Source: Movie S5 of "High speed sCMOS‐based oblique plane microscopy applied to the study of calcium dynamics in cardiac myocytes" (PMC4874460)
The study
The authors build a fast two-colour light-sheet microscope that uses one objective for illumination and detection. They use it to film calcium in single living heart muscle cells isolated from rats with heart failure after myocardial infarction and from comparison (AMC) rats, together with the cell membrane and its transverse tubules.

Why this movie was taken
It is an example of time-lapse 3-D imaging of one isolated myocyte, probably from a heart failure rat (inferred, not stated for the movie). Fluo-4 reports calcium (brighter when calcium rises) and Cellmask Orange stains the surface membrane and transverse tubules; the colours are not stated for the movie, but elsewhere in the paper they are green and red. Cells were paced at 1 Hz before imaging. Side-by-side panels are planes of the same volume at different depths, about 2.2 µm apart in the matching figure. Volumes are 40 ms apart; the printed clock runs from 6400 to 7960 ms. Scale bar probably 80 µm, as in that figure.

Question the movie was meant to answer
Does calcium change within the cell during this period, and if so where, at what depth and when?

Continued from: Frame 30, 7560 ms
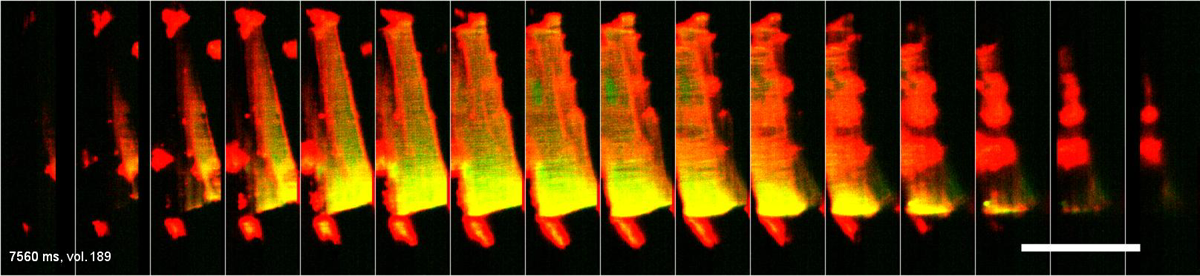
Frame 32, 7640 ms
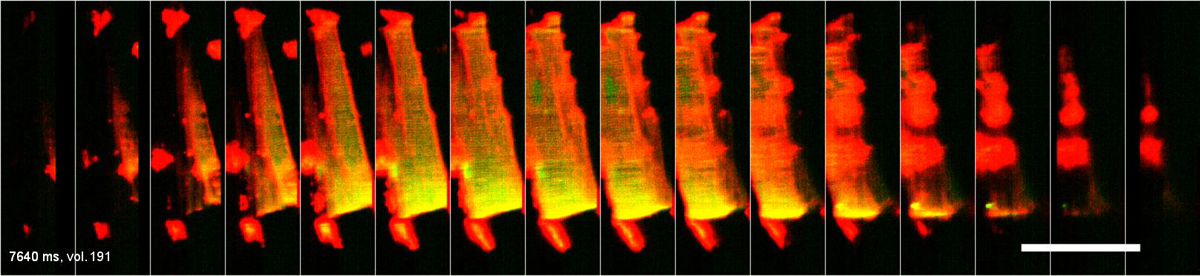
The myocyte is clearing calcium from its last-fired segment, and the relengthening is now more convincing. In the central planes, the brightest Fluo-4 band shrinks from about 25 to 12 µm against the far membrane, with a graded edge behind it. The side limb dims too. This still fits SERCA and sodium-calcium exchange clearing each site in order of firing.

The far end and its appendage move outward together in both volumes, by about 2 µm in all, while the notch in the lateral membrane further back barely shifts. The stretch between them is therefore lengthening, probably as calcium leaves troponin C, cross-bridges detach and titin and other elastic elements recoil. The tip itself remains high in calcium, so it may be carried outward by relaxing sarcomeres behind it.

A small Fluo-4 focus flares in two neighbouring planes of the recovered half at 7640 ms. It resembles a spark, and would mean that some ryanodine receptors there can already release calcium again, about 0.7 s after the wave passed; nothing spreads from it. The pocket beside the notch stays bright as its surroundings dim, suggesting slow clearance or trapped dye. The presumed nucleus still lags.

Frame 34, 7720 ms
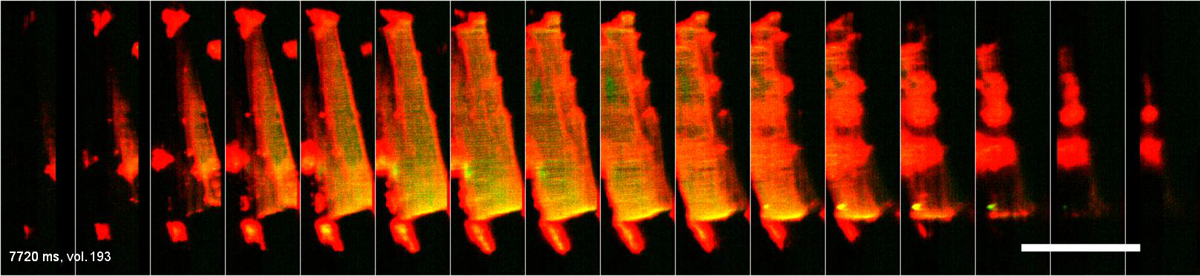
The myocyte has almost finished clearing the wave, and its far end keeps relaxing. In the central planes the roughly 10 µm high-calcium band dims in place and shrinks to a thin Fluo-4 line against the terminal membrane, with a shallow gradient behind it. With no unfired sites left, SERCA and sodium-calcium exchange are probably bringing the last release sites down towards diastolic calcium.

The far end and its appendage move outward by about another 1.5 µm, almost as fast as before and spread over both volumes, while the lateral notch stays put. They are now within roughly 1 µm of rest, which fits cross-bridges detaching and elastic recoil nearing its end.

The pocket beside the notch is now fading, so slow local clearance explains it better than trapped dye alone. The presumed nucleus also weakens slightly, supporting delayed calcium loss. The persistent deep spot stays bright and emerges in a neighbouring shallower plane as cytoplasm dims around it, again suggesting an isolated compartment. The focus seen at 7640 ms dies away, and no further clear release appears.

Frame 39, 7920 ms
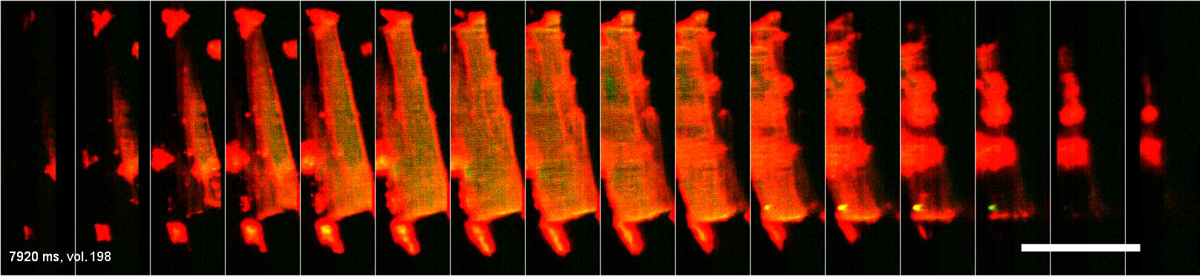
The myocyte returns close to its diastolic state as the last-fired sites finish clearing. Fluo-4 at the far terminal membrane falls most over the first two or three volumes, then slowly, leaving a faint line by 7920 ms. SERCA and sodium-calcium exchange would be expected to slow like this as free calcium falls, since less is available to transport. The pocket beside the notch loses most of its excess signal, again favouring slow local clearance.

The far end and its appendage move by half a micrometre at most, so elastic relengthening has essentially finished. The presumed nucleus still stands out, largely because Cellmask is sparse there. Its Fluo-4 signal, slightly below the neighbouring cytoplasm before the wave, remains slightly above it, so delayed nuclear calcium loss is probably almost but not quite complete. The persistent deep spot remains bright, having outlasted the whole wave.

No new focus appears, even at the initiation site about 1.3 s after it fired. Store refilling and recovery of ryanodine receptors may still be limiting release, though this movie measures neither.

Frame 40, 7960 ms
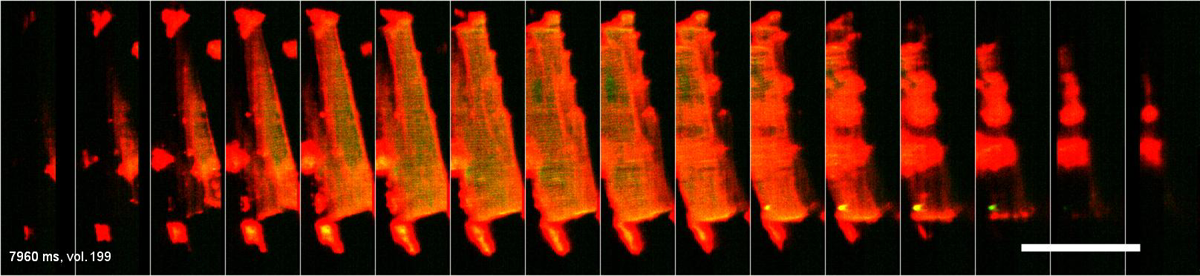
The myocyte stays at rest, with no visible change in calcium or length over this last volume. Fluo-4 remains low and diffuse through the cytoplasm, the presumed nucleus and the persistent deep spot keep their signal, and the Cellmask-stained ends and lateral notch hold position. Small differences in texture are no larger than noise, so there is no new spark or wave.

The movie therefore shows one complete calcium cycle. After scattered sparks, and a larger release about 7 µm away that failed to spread, a focus at mid-to-deep level beside the presumed nucleus ignited at about 6640 ms. Its wave reached the far end by about 7440 ms, and clearance followed in roughly the order of firing. Shortening followed the same order, first at the near end and then at the far end. That slow passage along the cell, rather than a synchronous rise, points to spontaneous sarcoplasmic reticulum release, probably propagated by ryanodine receptors. One wave in one cell cannot show whether infarction or tubule loss caused it, nor how soon another would follow.

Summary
In a heart muscle cell, ryanodine receptor clusters release calcium from the sarcoplasmic reticulum. Released calcium can trigger neighbouring clusters, activates the sarcomeres, and is then cleared mainly by SERCA and sodium-calcium exchange. Those molecular steps are known from other work; the movie shows the calcium and movement.

The myocyte begins near rest at 6400 ms, with brief sparks scattered along it. A larger mid-to-deep release at 6520–6560 ms fails to spread. From 6640 ms a site about 7 µm away launches a wave, which expands in three dimensions to the cell margins by about 6880–6960 ms. It then runs along the cell as one undimmed front at roughly 130–150 µm/s, reaching the far end by 7440 ms. Recovery starts near the surfaces by about 7120 ms and follows the front, each site staying high for about 0.2–0.4 s, longest in the central planes. Shortening begins by 6840 ms. The near end is drawn in by 8–9 µm by about 7040 ms and is nearly back by 7520 ms. The far end moves in by about 2 µm early and 5 µm in all at 7480 ms, then relengthens by about 7720 ms. By 7920–7960 ms the cell is back near rest.

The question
Yes: calcium changes, and the movie clearly shows where, at what depth and when. The wave starts beside the presumed nucleus, near one end, in mid-to-deep planes (6640–6800 ms). It spreads through most depths by 6960 ms, occupies a travelling band at 7240 ms, fills the far end at 7480 ms and is nearly gone by 7960 ms. Small sparks also occur at many sites and depths, mostly before the wave. Depth limits are less certain in the deepest planes, where axial blur and membrane-rich lobes confuse the signal.

The movie answers the cause only partly. Slow spread from one focus points to spontaneous release rather than a paced action potential, but one cell cannot implicate infarction or tubule loss.

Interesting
Many releases failed before one succeeded. The largest failure lay about 7 µm from the wave's origin and 80–120 ms earlier, and calcium there had not fully recovered when the wave began. Residual calcium might have primed the neighbouring site, or an overloaded store could have raised release everywhere. I am fairly confident about the sparks and the separation, but not the cause. Longer, faster recordings, followed by ryanodine receptor and tubule mapping in the same cells, would test it.

The front seemed to speed up from about 100 to 140 µm/s as it flattened, and crossed a Cellmask-poor strip without stalling. Planar fronts may recruit neighbours more effectively, and propagation may not need dense tubules. Confidence is moderate, since early speeds are coarse and the tissue itself was shortening. Compare front speed with curvature and local tubule density, and repeat in detubulated cells.

The presumed nucleus stayed raised after nearby cytoplasm recovered (7240 ms), and was only just above it at the end. Slower nuclear decay is known in rat ventricular myocytes (PMC6373492) and could prolong calcium-dependent gene signalling. I am fairly confident in the lag, less so in its identity. A DNA stain and nuclear-targeted calcium sensor would test both.

